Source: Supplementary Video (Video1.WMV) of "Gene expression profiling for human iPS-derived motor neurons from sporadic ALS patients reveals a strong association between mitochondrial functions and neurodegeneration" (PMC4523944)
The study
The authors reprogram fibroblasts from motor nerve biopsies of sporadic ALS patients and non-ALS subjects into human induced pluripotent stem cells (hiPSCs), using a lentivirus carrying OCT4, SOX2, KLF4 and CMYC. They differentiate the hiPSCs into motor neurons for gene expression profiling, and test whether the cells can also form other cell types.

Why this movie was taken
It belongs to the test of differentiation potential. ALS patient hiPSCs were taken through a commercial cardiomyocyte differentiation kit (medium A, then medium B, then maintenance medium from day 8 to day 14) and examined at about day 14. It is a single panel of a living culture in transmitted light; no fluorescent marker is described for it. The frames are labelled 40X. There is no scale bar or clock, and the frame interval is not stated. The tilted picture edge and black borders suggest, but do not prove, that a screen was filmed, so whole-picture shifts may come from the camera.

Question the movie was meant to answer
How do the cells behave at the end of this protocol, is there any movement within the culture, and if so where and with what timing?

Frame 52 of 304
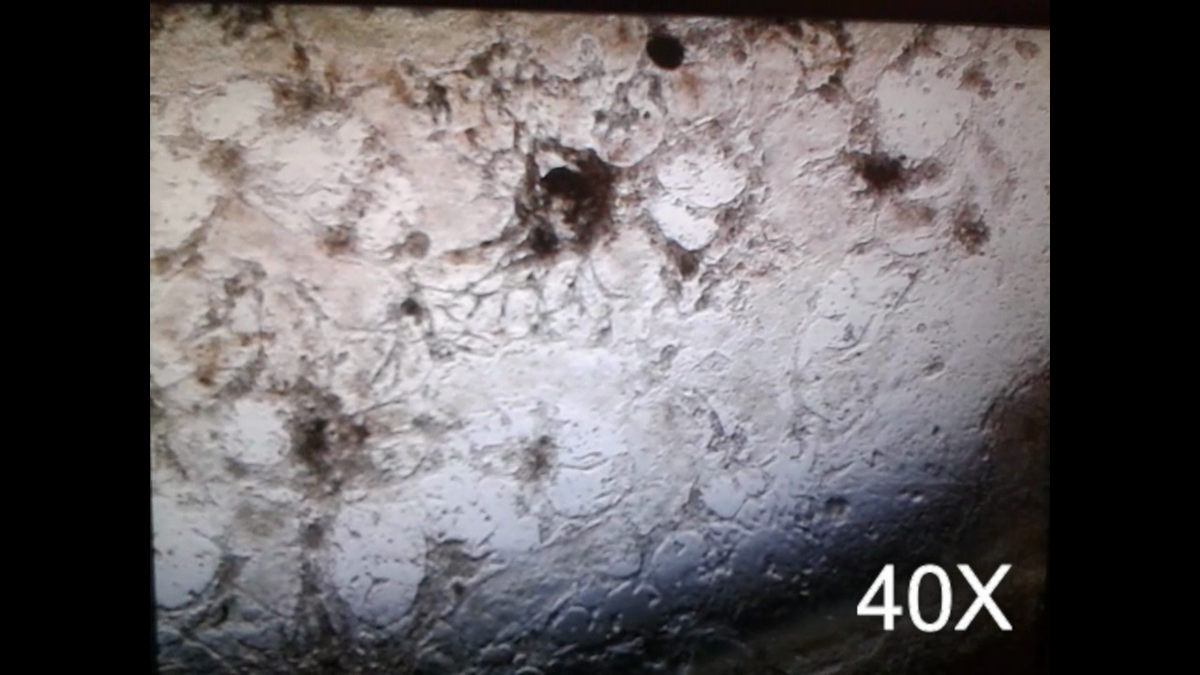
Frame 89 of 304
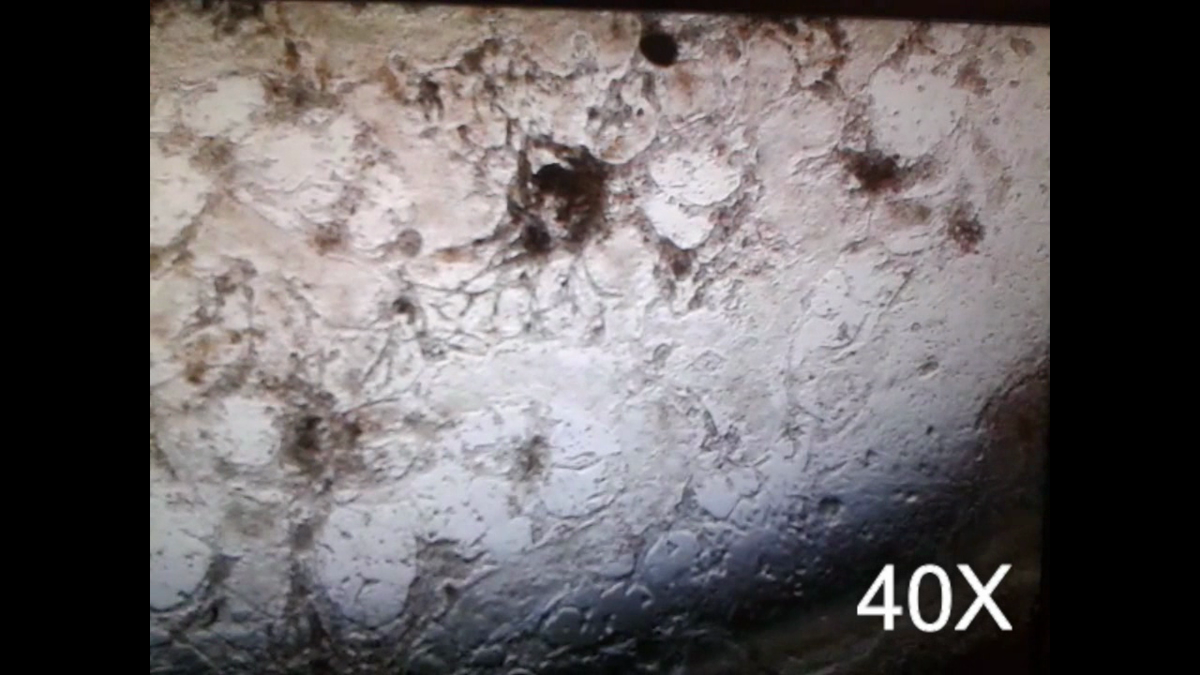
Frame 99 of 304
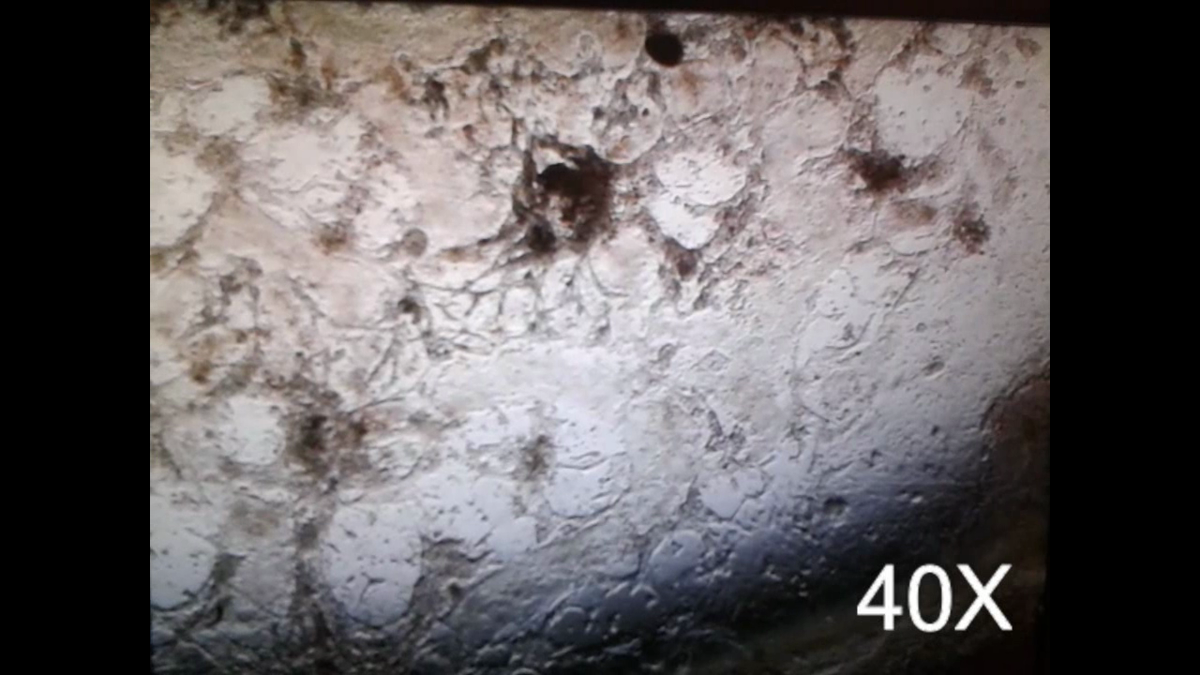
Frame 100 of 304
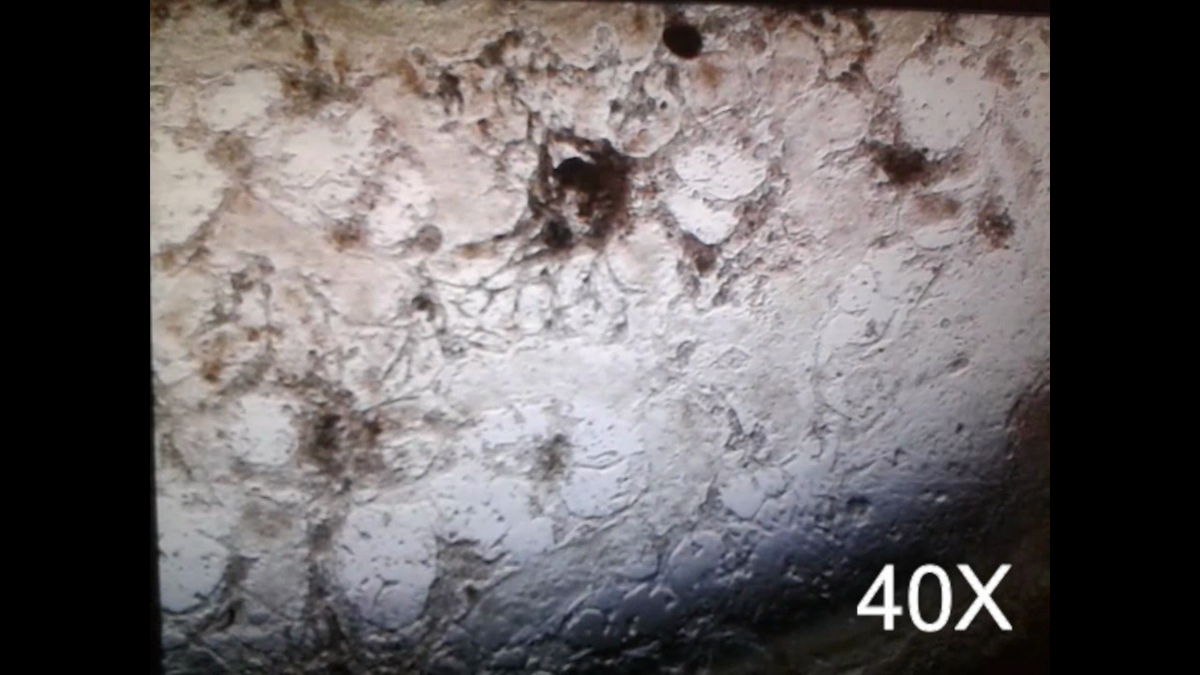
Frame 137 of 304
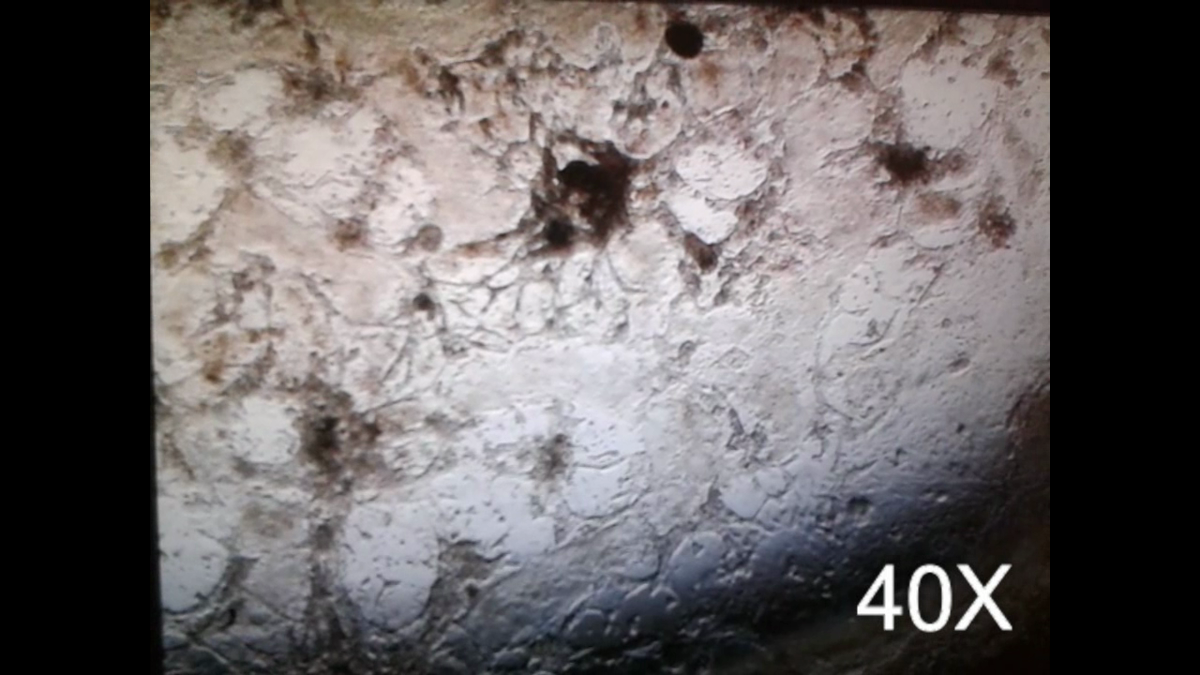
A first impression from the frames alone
The far node pulses twice inside each long contraction of the lower clump. Seen in frames: in every beat the node compacts, partly or fully loosens, and compacts again about 11, 11, 16 and 15 frames after the first pulse, while the larger clumps stay shortened. Inference: the lower clump's single long contraction may hide repeated excitation that its mechanics fuse, and the node, with quicker relaxation, would show the separate impulses. Other explanations are an early afterdepolarisation in the node, a re-entrant return of excitation, or passive unloading and reloading as the clumps on either side change tension. The pulse separation is longer in the last two beats than in the first two, so it is not rigidly fixed.

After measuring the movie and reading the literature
A small heart-cell knot contracts twice per beat
In one dish of heart cells made from an ALS patient's stem cells, a small knot of cells contracts twice in each of four filmed beats while a larger clump nearby contracts once; what triggers the second contraction was not recorded.

The limits come first. No voltage, calcium, drug or cutting test exists for this movie, so the cause of what follows is untested. The counts are one culture, one node and four beats.

The movie shows a day-14 cardiomyocyte culture made from ALS patient stem cells. Two large clumps, upper and lower-left, contract in each beat, and a small dark knot sits in the strands between them. Does the knot really contract twice, and could the lower clump hide a second impulse?

The doublet is real in 4 of 4 beats. The knot's area strain falls in two steps, at half-height frames 32/45, 119/131, 200/216 and 273/287. Landmark distances repeat all eight shortenings, and moving the measured region does not remove them. None of 169 quiet patches shows a comparable step at all four second-pulse times. No pulse pair crosses the picture jump at 99/100.

Some of the original wording fails. Separations are about 13, 12, 16 and 13 frames, so only beat 3 is clearly longer. The lower clump does stay shortened, but the main upper clump is relaxing at the second pulse in beat 1, and its lower-left edge contracts a second time in beats 3 and 4.

In beat 2 both clumps hold still while the knot and a patch above it contract sharply, so passive loading does not explain that beat. I infer a second excitation reaching the bridge. In beats 3 and 4 the upper edge leads the knot by half a frame to one frame, and the patch above follows. That argues against an afterdepolarisation confined to the knot, but it is two beats at the sampling limit. Against a travelling wave, the edge shows nothing at the second pulse in beats 1 and 2, although in beat 1 it had already relaxed. An afterdepolarisation in the knot, or a second pacemaker, remains possible.

Fused impulses in the lower clump are not supported: its contraction lasts 42, 41 and 42 frames, and none of 73 subregions shows a second step. The upper clump lasts about ten frames longer in the one complete beat where its edge re-fires, a single instance.

The authors report only a spontaneously contracting syncytium, without timing. The nearest paper opened, on networks bridged by fibroblasts, describes slowed propagation and lost synchrony. Slow strands, afterdepolarisations and delay-driven extra beats are also known. What is left as new is the regional doublet itself, an ordinary kind of irregular beating in an unusual place. Without a control culture it says nothing about ALS.

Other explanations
1. Afterdepolarisation or triggered beat starting in the node. For: close coupling (12-16 frames), and the node is the only part with a second pulse in 4 of 4 beats. In beats 1 and 2 the node and the patch above start together, within 0.3 frame, so the node could be the origin. Against: the upper edge leads by 0.5-1 frame in beats 3 and 4, and the node is nearly relaxed before the second pulse in beats 2 and 3. About 22%.

2. An independent faster pacemaker followed only by fast-recovering tissue. For: variable coupling. Against: the node is silent in the long gaps between beats. It is one possible source within the 60% above; on its own, as an unrelated rhythm, about 8%.

3. Passive unloading and reloading. For: in beat 1 the upper clump's half-relaxation (50) falls close to the node's own relaxation (+4.3% step at 50), and in beats 3 and 4 the edge contracts with the node. Against: beat 2; no node step at the upper clump's own contraction in beats 1 and 4 (+0.8, 0.0%); no step at later clump relaxations (-0.3 to -0.5%). The -1.25% at 192 is partly window overlap with the node's onset at 197. About 7%.

4. Camera, registration, duplicate-frame or splice artefact. Against: nulls, landmark distances, four repeats and jittered regions. About 3%.

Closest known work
NEAREST, opened by keyword passages: PMC3123623. Two cardiomyocyte networks joined by fibroblasts: propagation slows with each added fibroblast and synchrony is sometimes lost. Same: clumps coupled through a bridge with unstable timing. Differs: engineered chip, delays of milliseconds, and no double contraction of a bridging node in the passages read. Left as new here: a bridging node contracting twice per beat, with the clump edge joining in 2 of 4 beats.

PMC4585316 (opened by passages): murine stem cell-derived cardiomyocyte strands conduct slowly and unevenly, which may favour re-entry; no block seen. Same: proposed substrate. Differs: paced strands, no doublets.

PMC3433449 (opened by passages): early and delayed afterdepolarisations in RyR2-mutant iPSC cardiomyocytes. Same: the rival mechanism. Differs: single-cell recordings.

PMC12900431 (opened by passages): phase resetting of iPSC-cardiomyocyte spheroids, with conduction delay used to model patient bigeminy. Same: coupled-focus rival. Differs: optogenetic pacing and modelling.

PMC7070090 (listing only): spontaneous re-entrant waves in hiPSC-cardiomyocyte rings. PMC5805275, PMC3984432 (listings only): video motion analysis of beating cardiomyocytes.

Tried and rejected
A single reference frame for the whole movie (geometry changes at the 99/100 jump); each side was referenced separately. The first parallel optical-flow run failed on memory. The grid search for two-step contraction also flagged a lower-clump band and a far-left patch: the band's steps are 3-4 frames apart inside the initial contraction, and the far-left patch contracts later in the wave with a second contraction in beat 3 only. Passive loading was rejected mainly on beat 2. Lower-clump fusion was judged unsupported, not excluded. Screen left and right edge detection gave no usable readout; the top edge did move at 99/100.

